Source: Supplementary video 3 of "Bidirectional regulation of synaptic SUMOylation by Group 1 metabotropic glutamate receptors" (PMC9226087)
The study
The authors use live imaging and biochemistry in rat neurons to ask how the glutamate receptors mGlu1 and mGlu5 affect the amount of SENP1, an enzyme that removes SUMO from proteins, at synapses.

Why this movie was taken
It tests one drug combination. DHPG activates both mGlu1 and mGlu5; JNJ16259685 blocks mGlu1. A secondary dendrite of a cultured rat hippocampal neuron (18-21 days in vitro) expresses GFP-tagged human SENP1 from a Sindbis virus. Grey level is GFP fluorescence. TTX (0.5 µM) is used to lower neuronal activity. The recording covers a basal period, JNJ16259685 (0.5 µM) + DHPG (50 µM), then washout. Single panel, single spinning-disk confocal slice, 37 °C. The supplement gives 0.033 Hz (about one frame per 30 s), played at 16 fps; the printed clock runs from 00:00:00 to 01:10:00 (h:min:s). No scale bar is visible in the frames seen.

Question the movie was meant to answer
Does GFP-SENP1 fluorescence in the dendritic spines and the dendritic shaft change during the drug treatment or the washout, and if so when and how?

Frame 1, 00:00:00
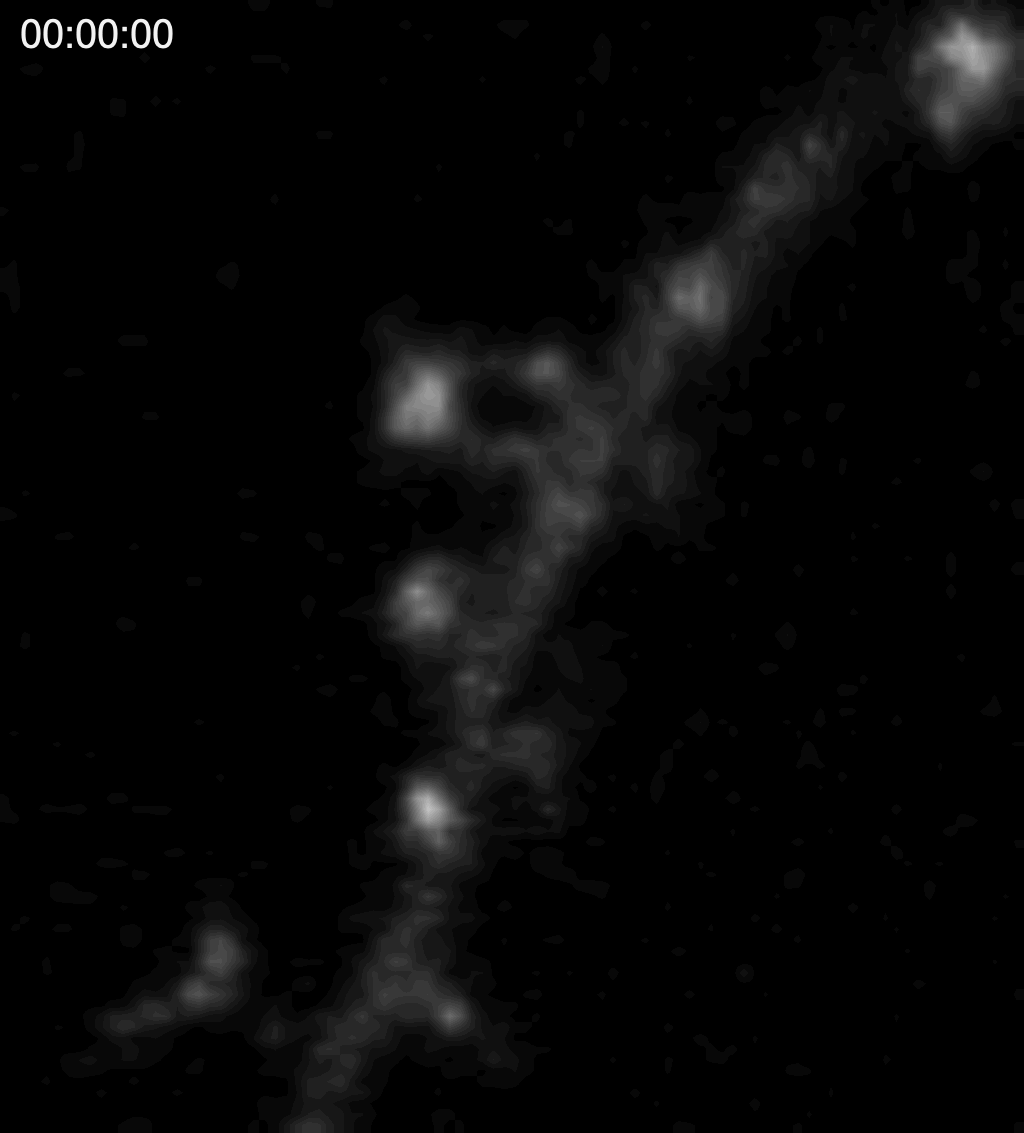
This stretch of dendrite carries GFP-SENP1 at rest, concentrated in its spines, the small protrusions that receive most excitatory synapses. Several rounded heads beside the shaft outshine it, and one is joined to the shaft by a dim neck. A spine head is usually thinner than the shaft, so a freely diffusing protein should not look brighter there. The enzyme is therefore probably held in the heads by binding partners, although a single confocal slice also favours whatever lies in focus. The shaft holds a weaker, patchy pool that could exchange with the spines through their necks.

SENP1 strips SUMO from target proteins, so its amount in a spine helps set the local balance between SUMO addition and removal. Glutamate acting on mGlu1 and mGlu5, both typically Gq-coupled, can raise calcium and activate protein kinase C, signals that could change how long SENP1 stays. TTX is used here to suppress action potentials and so limit activity-driven glutamate release. DHPG with mGlu1 blocked by JNJ16259685 should leave mainly mGlu5 active, testing whether that receptor alone shifts SENP1.

At clock zero, presumably the basal period, this frame sets the reference. GFP reports where the virally expressed enzyme is, not its activity, and one frame cannot show exchange.

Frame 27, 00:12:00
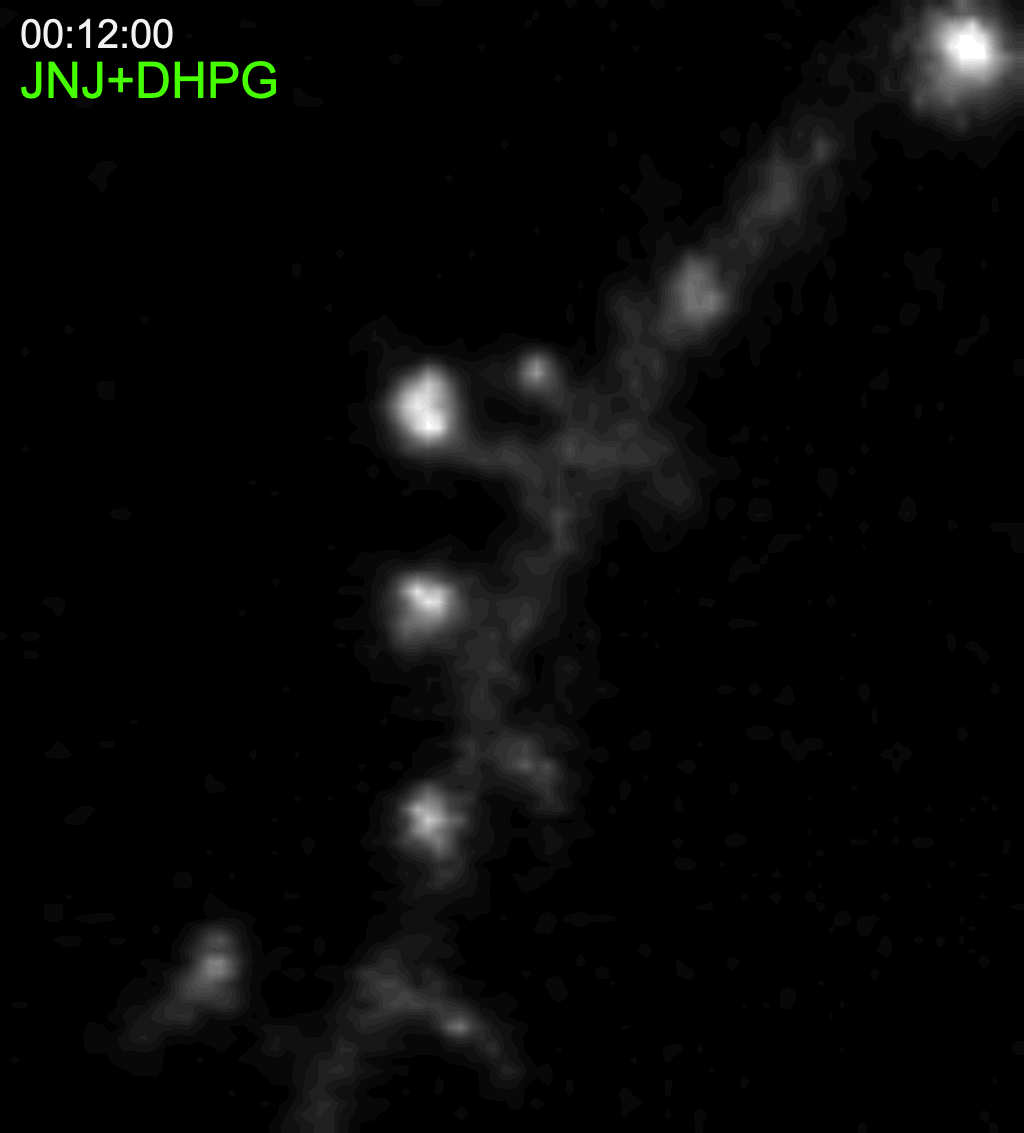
Several spine heads gain GFP-SENP1 while the shaft beside them dims, by roughly a sixth, but most of this shift comes before the drugs. The two large heads on the same side of the dendrite are already brighter by about 2 to 6 minutes and the isolated head farther down also gains; JNJ16259685 + DHPG is marked only from 10:00. The early gain therefore cannot be credited to mGlu5, and the basal period was not a flat baseline.

The enzyme may be moving from the shaft into these heads and being held there, perhaps as the spines adjust to low activity under TTX. A small focus drift toward the heads could give the same pattern, and the responses are uneven: the head close to the lower shaft gains little. The spines keep their positions while their outlines change subtly, as actin-driven motility or refocusing would produce.

In the first two minutes of drug, these heads stay bright without a distinct new step, so any mGlu5 effect on SENP1 is still unresolved.

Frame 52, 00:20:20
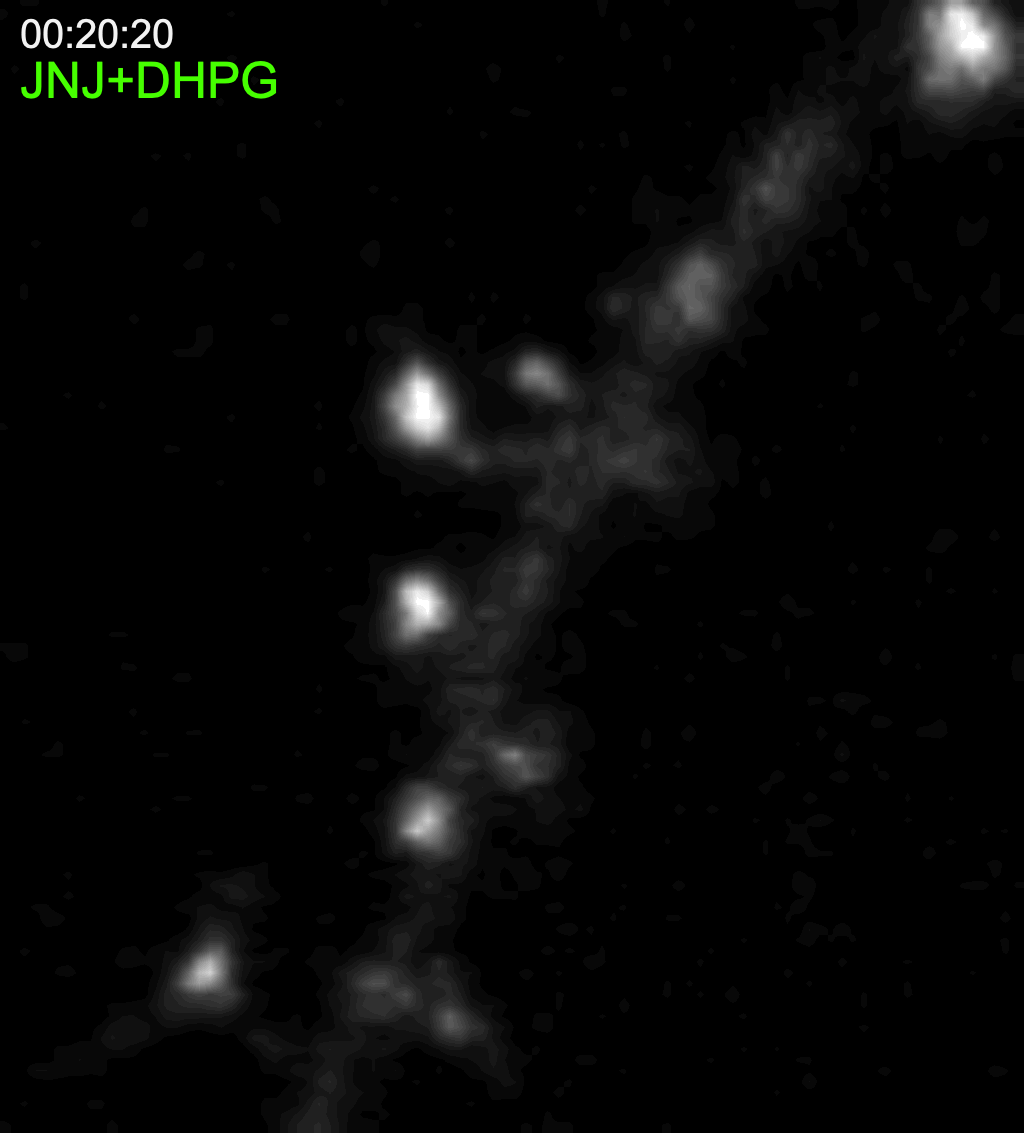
The spines add GFP-SENP1 more slowly than before the drugs, now about 10 minutes into treatment. The large head on the long neck brightens until its core is close to saturation, so a further rise there could be hidden. The next head down ends slightly brighter, but it fluctuates along the way. The isolated head farther down and the small spine at the lower shaft also gain modestly, while the head close to the lower shaft shows no lasting gain. The shaft is nearly level at first and then dims by about a tenth near the end, a direction that would fit enzyme moving into spines but is too small to separate from focus.

Gq signalling from mGlu5 can start within seconds, but a change in how long SENP1 is retained would build up over minutes. Earlier work in rat neurons found that mGlu5 stimulation slows SENP1 exit, so that it accumulates at postsynaptic sites over time (reviewed in PMC7693135). A slow, uneven gain would fit that, though this one continues a rise that began before the drugs.

The isolated head changes from elongated to compact as it brightens, probably through actin remodelling or a shift in the focal plane, so part of its gain may be tightening.

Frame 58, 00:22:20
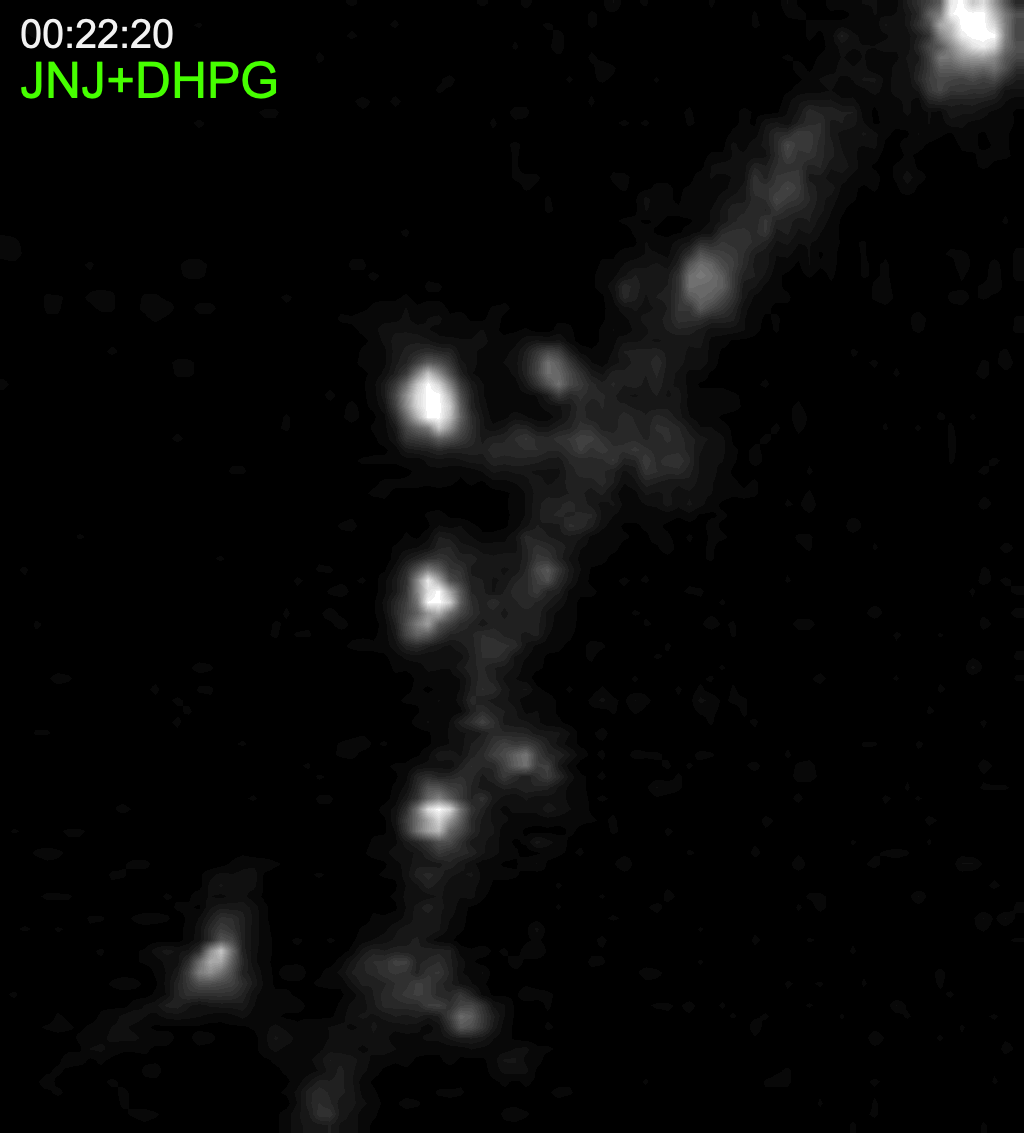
The spines keep their GFP-SENP1 at roughly the same level over these two minutes, about 12 minutes into mGlu5-biased stimulation. The long-necked head remains close to saturation, and the small brightening of the head beside the lower shaft is no larger than its usual flicker. The shaft is still slipping slowly, by a few percent, without a matching rise in the large heads, so a net transfer between the two pools is not shown. A steady level does not mean the enzyme is immobile: molecules may still pass through the necks, with entry matching exit. If mGlu5 is slowing exit, the gain is too gradual to show in this interval or has already levelled off.

The more lasting change is within the second large head, which goes from compact to notched, with a dimmer side lobe that persists. Actin is probably reshaping the head, or the enzyme is unevenly distributed inside it, although a slight focus change could also expose the lobe. This redistributes signal without clearly adding to it.

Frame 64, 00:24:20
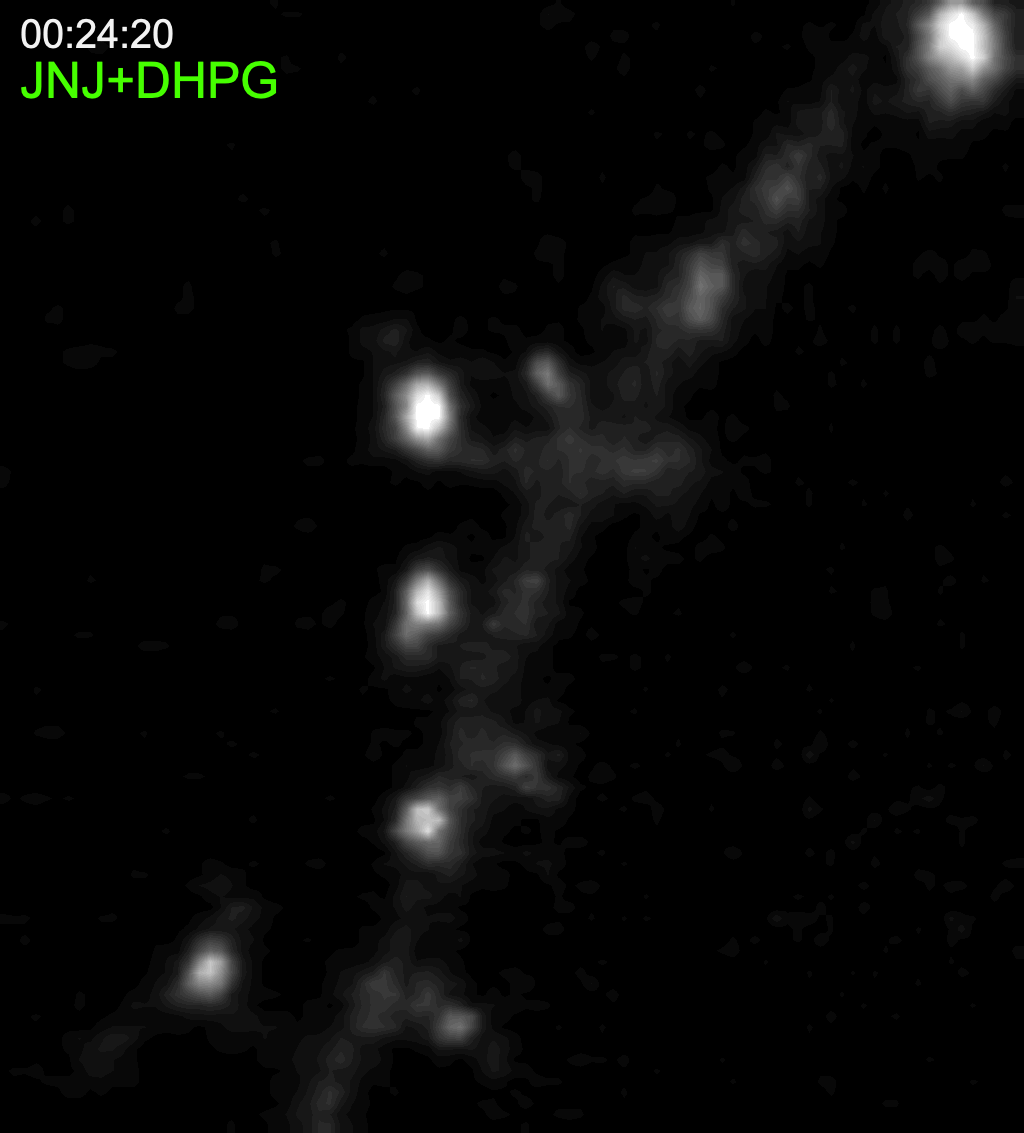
The spines keep most of their GFP-SENP1, now about 14 minutes into mGlu5-biased stimulation. The long-necked head stays near saturation and the head beside the lower shaft dips slightly within its usual flicker. The large heads, the small spines and the shaft all slip a little together, as a small focus change would produce, rather than one pool gaining what another loses. Entry and exit through the necks are therefore probably close to balanced. If mGlu5 has slowed exit, spine content may already have settled at a new level, or the effect may be too small to see here. Steady brightness cannot tell these apart; photobleaching recovery could measure the exchange.

The shaft is now clearly dimmer than when the drug was first marked. Because its fall began before the drug, and a neurite tilting out of the slice would also lose signal, it is not by itself evidence that mGlu5 draws enzyme into spines.

The second large head keeps its dim side lobe, on the side away from the shaft, while its bright core varies in outline. This persistence favours a real feature over noise: an irregular head, a neighbouring small protrusion, or enzyme held unevenly inside. GFP-SENP1 does not mark spine volume, so actin-driven shape change cannot be separated from enzyme redistribution.

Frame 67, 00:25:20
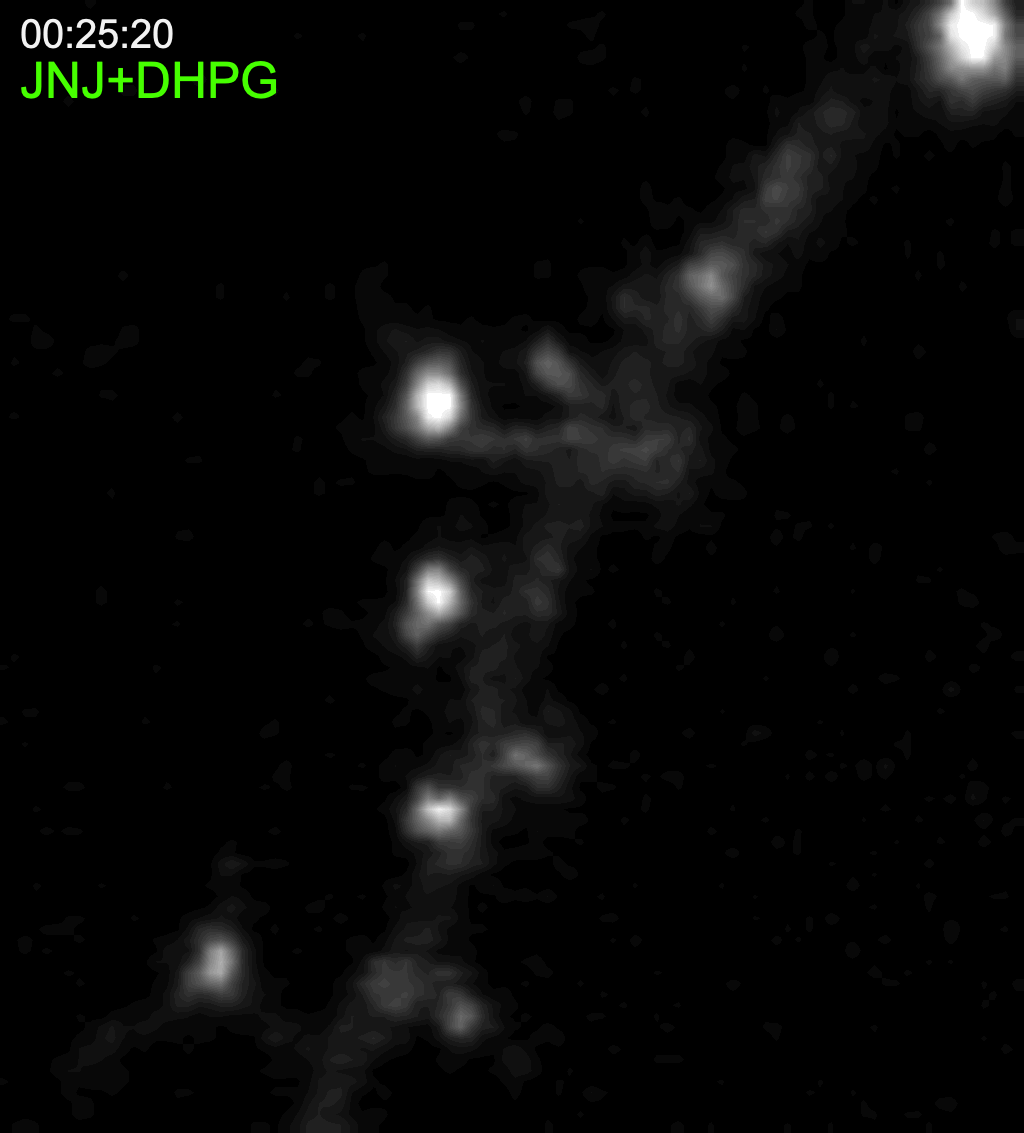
The spines hold their GFP-SENP1 steady through this further minute, about 15 minutes into mGlu5-biased stimulation, and the shaft keeps its dim, patchy pool. The whole dendrite shifts slightly together, so this is drift rather than spine movement. The head beside the lower shaft dims and recovers within its usual flicker.

The neck of the large, near-saturated spine now shows as a continuous dim thread reaching the shaft. Some enzyme therefore occupies the passage through which the two pools would exchange. Because neither the head nor the shaft changes clearly, the neck has more likely come into the confocal slice than begun carrying a burst of SENP1.

The side lobe of the second head fades into its core and then reappears in the same place within tens of seconds. That return supports a real small feature, but it also shows that the lobe's visibility depends on focus or noise, so the earlier suggestion of actin remodelling is weaker.

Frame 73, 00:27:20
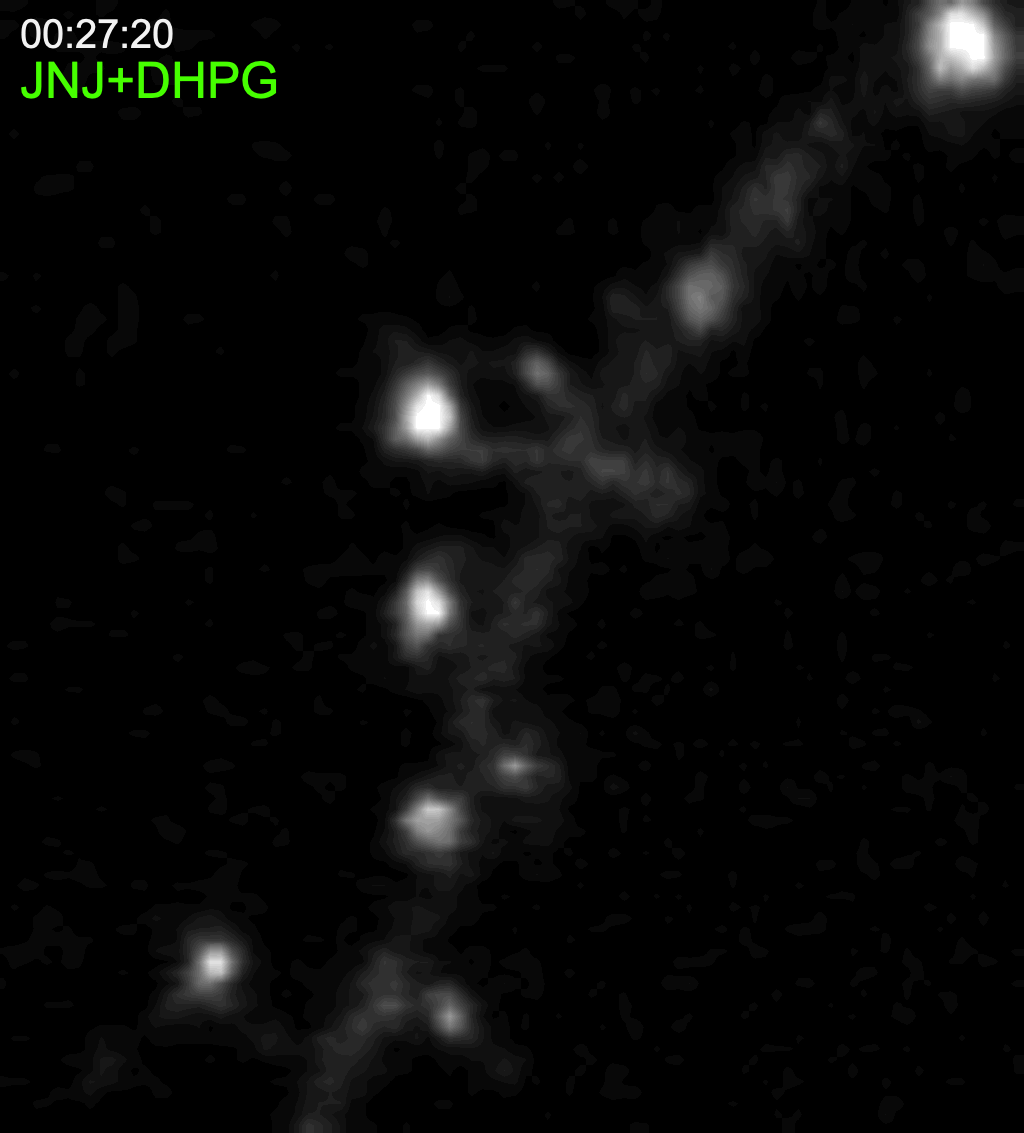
The spines keep their GFP-SENP1 with no lasting gain or loss, now about 17 minutes into mGlu5-biased stimulation, and the shaft pool stays dim and patchy. The head beside the lower shaft ends a little dimmer and more diffuse, but it has varied this much before. The small spine across the shaft from it narrows to a faint point, broadens and narrows again, so the enzyme is not draining steadily from that spine.

The neck of the near-saturated spine fades and returns while its head stays bright. This supports the view that the neck is moving in and out of the confocal slice, or sits near the noise, rather than carrying pulses of SENP1. The second head's side lobe likewise merges into an elongated core without a clear gain in signal. If mGlu5 is slowing SENP1 exit, any extra retention has probably levelled off or is too slow to show over two minutes; washout may help to separate these.

